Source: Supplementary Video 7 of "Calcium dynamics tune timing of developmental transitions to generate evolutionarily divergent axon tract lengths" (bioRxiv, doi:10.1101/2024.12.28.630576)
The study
The authors grow human and mouse brain organoids from embryonic stem cells, place slices in micropatterned PDMS devices where axon tracts grow out into a channel, and compare axon growth and calcium activity between species and under drugs.

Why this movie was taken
It is one of a set of human recordings under different treatments (DMSO control, nimodipine, BayK8644). This one shows an axon tract of a human organoid slice (day 69 in the caption; the related figure says day 70) treated with BayK8644, an agonist of L-type voltage-gated calcium channels; the dose for this recording is not stated. The calcium sensor GCaMP7f, delivered by AAV, brightens when calcium rises. Single panel, single confocal plane, 60x water lens, in false colour (apparently dark purple low, yellow-white high; no colour key is given). One frame per second, clock 0 to 300 s. Scale bar 10 µm. The round bright bodies are not identified by the paper.

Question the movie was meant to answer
What does the calcium signal in the axons do over five minutes with this drug present: where, how strongly, how often and for how long does it change, if at all?

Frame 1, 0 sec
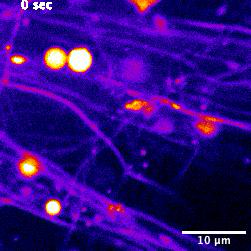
These are axons that have grown out of a human brain organoid slice, most running in loose bundles, with single thin axons crossing the gaps between them. At rest, an axon keeps cytosolic calcium near 100 nM by pumping it out or into the endoplasmic reticulum. Depolarisation opens voltage-gated channels and calcium enters, and internal stores can add more. BayK8644 favours long openings of L-type channels, so it should amplify entry when the membrane depolarises, rather than force steady entry by itself. The movie tests whether these axons then produce calcium rises, and whether those stay local or travel along the shaft.

At this moment most shafts carry a low, fairly even GCaMP7f signal, which probably reflects near-resting calcium. One curved axon bridging the gap between bundles stands out from the other thin crossing axons, bright along about 30 µm. It may have been caught during a calcium rise, or simply hold more sensor. Another axon, above that gap, is brighter with swellings along or against it, which could be raised calcium, more sensor or a thicker segment. One frame cannot separate these. The saturated round bodies are unidentified; they may be swollen or dying axon fragments holding high calcium, but their brightness alone does not show signalling. No axon can yet be called active, and because the drug is already present, this is not an untreated baseline.

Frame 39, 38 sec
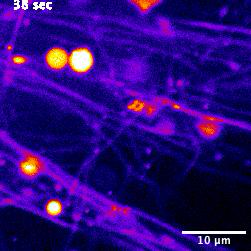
Individual axons are producing brief calcium transients, several of them repeatedly. The curved bridging axon was caught in one at the start: its GCaMP7f signal falls to near baseline within 2 s, and it fires again at 22-24 s. A second axon crossing the gap, rising from the lower bundle, is lit from 3 to 8 s. A shaft in the lower bundle is the most active: it rises at 8-9 s, peaks near 11 and again at 15 s before clearing, and rises again near 25 and 35 s. A straight axon in the upper bundle brightens with it at 15, 25 and 35 s, so the two may share input or be branches of one neuron.

Each rise fills a long stretch of shaft and spares its neighbours, which fits action potentials opening voltage-gated channels along the axon, with pumps and buffers then clearing the calcium. In mouse peripheral nerve, single action potentials do raise calcium along the shaft, partly through L-type channels (PMC4889576). Release from stores is not excluded, and no travel direction is resolved. BayK8644 may enlarge these rises, but this recording alone cannot show that. The swollen axon and round bodies stay bright without such transients, so their signal is not this kind of activity.

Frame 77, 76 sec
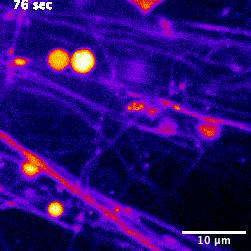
The lower-bundle shaft fires repeatedly and, by the end of this interval, before it has recovered. A single rise at 54-55 s falls by half in about 1-2 s and is nearly gone by 59 s. A stronger one peaks at 63 s, but the GCaMP7f signal is still raised when the shaft rises again at 68-71 s and once more at 74-76 s, so entry now outpaces removal.

At 76 s the rise spans more than 25 µm while parallel shafts stay dim, which points to excitation confined to one axon membrane rather than calcium spreading through the bundle. An action potential crosses this distance in well under a millisecond, too fast to show a direction here. Because the 54 s rise cleared quickly, the long signal after 63 s probably means repeated spikes or prolonged entry, not slow pumps. BayK8644 could favour either, but this movie has no control.

The straight upper axon, and a segment in line with it beside a pale swelling, rise more weakly with the lower shaft near 55, 63 and 71 s, repeating their earlier pairing. The curved bridging axon fires on its own schedule, at 41 s and 65-66 s. A faint axon crossing the gap from the left lights at 66 s, and a thin upper-bundle axon at 73 s. The round bodies do not follow any of these.

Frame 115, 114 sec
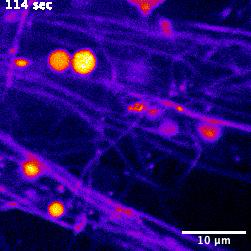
The lower-bundle shaft is clearing its calcium in steps and returning to rest. Its GCaMP7f signal falls from 79 s, rises slightly again near 85 and 89 s, and reaches baseline by about 93 s, where it stays. Since this axon cleared an isolated rise at 54 s within about 5 s, the longer decline probably reflects a few further spikes or continued entry, rather than pumps and exchangers that have become slow.

The return to rest with BayK8644 still present fits a drug that prolongs channel opening during depolarisation rather than holding calcium entry on. The weaker rise beside the pale swelling also subsides, while the swelling itself persists.

Activity passes to thinner axons. The upper-bundle axon seen at 73 s fires again at 89 s, the axon crossing the gap from the left brightens weakly at 90 s and more clearly at 105 s, and a long shaft along the top of the upper bundle stays lit from 97 to 100 s. Most of these rises halve within 1-2 s, as expected of one or a few spikes. The curved axon stays faint. The round bodies remain bright while the axons quieten, further separating their signal from firing.

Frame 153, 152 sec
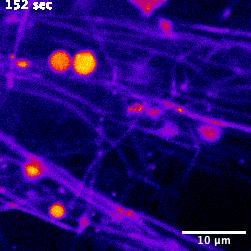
The lower-bundle shaft stays at rest while other axons fire, in two contrasting ways. A faint shaft slanting from the upper bundle across the gap rises at 115 s and then fades over more than 20 s, with small rebounds near 121 and 132 s, reaching baseline by about 139 s. Those rebounds suggest repeated spikes at a falling rate, though slow removal could contribute.

The thin axon crossing the gap from the left instead fires briefly, at 135 s and more strongly at 146 s, each rise halving in about a second. A segment at the far right of the upper bundle brightens and fades in the same second both times, as it did at 66 and 105 s. The two lie roughly in line, so they are probably one axon about 40 µm long whose middle is hidden among the bundle's fibres; two axons driven together remain possible.

A thin upper-bundle axon also fires near 139 s. So under the same drug one axon holds calcium for 20 s while another clears in 2 s, which fits different firing patterns, though differences in channel number or clearance could contribute. Neighbouring shafts do not follow, so activity remains sparse and axon-specific. The swellings and round bodies show no matching rise.

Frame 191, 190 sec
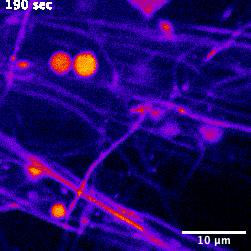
Several axons now carry high calcium at the same time, and the strongest rise of the recording so far begins. At 187 s a shaft in the lower bundle more than doubles its GCaMP7f signal within a second and stays high. It crosses the earlier active lower-bundle shaft at a shallow angle and lies about 1 µm away from it toward its outer end, so it is a second axon, silent until now. At 188 s the left crossing axon and its far-right segment fire, and by 190 s another axon bridging the gap is lit from the upper bundle to beyond the lower one, together with a separate, higher segment at the far right.

That bridging axon fired just as strongly at 155-157 s, again with the same far-right segment, so these two are probably one axon or driven together. Other events between were solitary: a thin upper axon at 157 and 168 s, a process along the edge of the lower bundle at 161-164 s, and the curved axon at 174 s.

The bright crossing point may simply be two overlapping signals, since the bridging axon continues past it. Shared drive from the organoid network, or chance, could align these axons within 3 s; they start 1-2 s apart, not as one event. Many parallel shafts remain dim, so BayK8644 is not raising calcium uniformly.

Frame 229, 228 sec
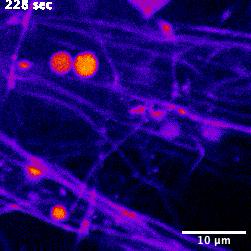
The axons that overlapped at 190 s follow different schedules, so their overlap was not a fixed coupling. The second lower-bundle shaft stays raised from 187 to 207 s, with fresh rises near 193, 198 and 205 s, then falls to rest within about 3 s. It rises again at 216 s, holds until about 225 s and clears by 228 s. Once the renewed rises stop, clearance is fast, so the long episodes reflect repeated spikes or prolonged entry, not fixed slow removal.

The bridging axon clears by about 194 s and fires again, briefly, at 207-209 s, overlapping the end of the lower shaft's first episode but not its second. This weakens the idea that the two are branches of one neuron or always driven together. The far-right segment does brighten with the bridging axon again, as at 155 and 190 s.

The second gap-crossing axon, last lit near 5 s, fires at 193-196 s, and the left crossing axon with its own far-right segment at 202 s. At 215-217 s the first lower-bundle shaft wakes after two minutes at rest, and the straight upper axon rises with it, as they did repeatedly in the first 75 s, so that pair remains linked. By 228 s these axons are near rest with BayK8644 still present.

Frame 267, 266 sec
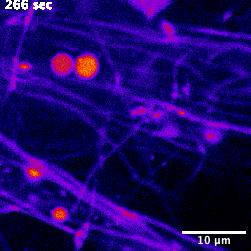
Both lower-bundle shafts and the bridging axon stay at rest, and calcium entry is confined to brief events in a few thin axons. After a lull to about 240 s, the long shaft at the top of the upper bundle fires at 243-245 s and again at 255-258 s, and a thin process at the edge of the lower bundle rises weakly near 244 s. At 252-253 s the left crossing axon and its far-right segment fire together, repeating a pairing already seen many times, which strengthens the view that they are one axon. The curved bridging axon fires at 257-258 s, its first rise since 174 s.

Each rise fades within a few seconds, so the calcium load is small and removal works normally. The intervals between one axon's events range from about 10 s to more than a minute, with no shared rhythm.

The right-hand swelling beneath the upper bundle behaves differently: its core recovers part of its brightness over about 20 s and stays there to 266 s, after a much larger decline over the preceding minutes. Its neighbour hardly changes. Movement through the focal plane could explain this, though slow local calcium accumulation is not excluded. BayK8644 still produces no sustained, tract-wide rise.

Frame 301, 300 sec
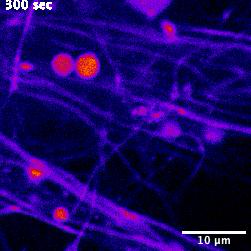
Thin axons keep firing to near the end, while the lower-bundle shafts stay at rest. The bridging axon and its far-right segment light together at 268-270 s, as strongly as in earlier events and for the fourth time without exception, so they are almost certainly one axon or driven as one. Two upper-bundle axons fire almost together at 273-275 s, and the left crossing axon with its own far-right segment at 290-291 s. All are dim again within a few seconds, and the tract is quiet at 300 s, so BayK8644 is not forcing continuous entry. Over five minutes these axons showed sparse, repeated transients, sometimes overlapping between axons, separated by recovery. Without a control of the same tract, their size or frequency cannot be attributed to the drug.

Beneath the upper bundle, the right-hand swelling varies without following these events and loses its bright core in the last few seconds, while its neighbour is slightly brighter than at 266 s. This slow, opposed drift is more likely movement through the focal plane than calcium signalling.

A swelling on a thin process below the lower bundle slides outward by about 2.5 µm between roughly 280 and 291 s, near 0.2 µm per second, leaving a narrow shaft behind. Transport of bulky cargo or a moving bulge of cytoplasm could explain this; it is displacement, not a calcium transient.

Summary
Axons keep resting calcium low by pumping it out or storing it. Spikes probably open voltage-gated channels along the shaft, and clearance then restores rest; BayK8644 should prolong L-type openings during depolarisation. Here GCaMP7f reports sparse, repeated rises that fill long stretches of single axons while parallel neighbours stay dim. A curved bridging axon fires at 0, 23, 41, 66, 174 and 258 s. One lower-bundle shaft fires often from 8 to 90 s, then rests until a short rise near 216 s. A second lower-bundle shaft is silent for three minutes, then highly active at 187–207 and 216–226 s. Another bridging axon fires at 155, 190, 207 and 269 s with a far-right segment, and the left crossing axon fires at least ten times, to 291 s, with a different far-right segment. Swellings and round bodies do not follow these rises. Spikes were not recorded, so firing is inferred, and no travel direction was resolved.

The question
The movie answers the question partly. Calcium rises along individual shafts, not throughout the tract. Most events in thin axons last 1–3 s at half height, each axon firing from about twice to more than ten times in five minutes. The longest episodes, about 20 s, are built from repeated rises, and an isolated rise in the first lower-bundle shaft (54 s) cleared within about 5 s. Signal rises range from faint to more than double baseline, but no calcium concentration can be given. The frames at 76 and 190 s show active axons, while 228 and 300 s show recovery with the drug present. One frame per second can merge closely spaced spikes and hides direction. BayK8644's effect cannot be judged here: shaft-wide rises also occur in the DMSO recording, though weaker, and are rare in the nimodipine one, but each is a single recording of a different tract.

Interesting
1. The round bodies dim steadily, one unsaturated body losing about 60% of its displayed signal by 300 s, while resting axon shafts lose roughly 10–30%. They may be sealed fragments whose bleached sensor is not replaced, or their calcium may be falling. The dimming is clear, its cause uncertain. Bleaching one body, with a calcium-insensitive dye as reference, would test for exchange with axons.

2. Some pairs always fire together: the left crossing axon with one far-right segment in at least ten events, and a bridging axon with another in four of four. Each pair is probably one axon; confidence is fairly high. The first lower-bundle shaft and the straight upper axon also rise together, including at 25, 35, 63, 71 and 216 s, though they lie far apart, so they may be branches of one neuron or share input. Sparse labelling would trace continuity, and faster imaging with local stimulation would test coupling.

3. A swelling below the lower bundle slides about 2.5 µm outward between about 280 and 291 s, leaving a narrow shaft. It could be cargo transport or a moving cytoplasmic bulge. Displacement is fairly certain, mechanism is not. Labelling mitochondria, lysosomes and membrane, then perturbing microtubules or actin, would help separate these.

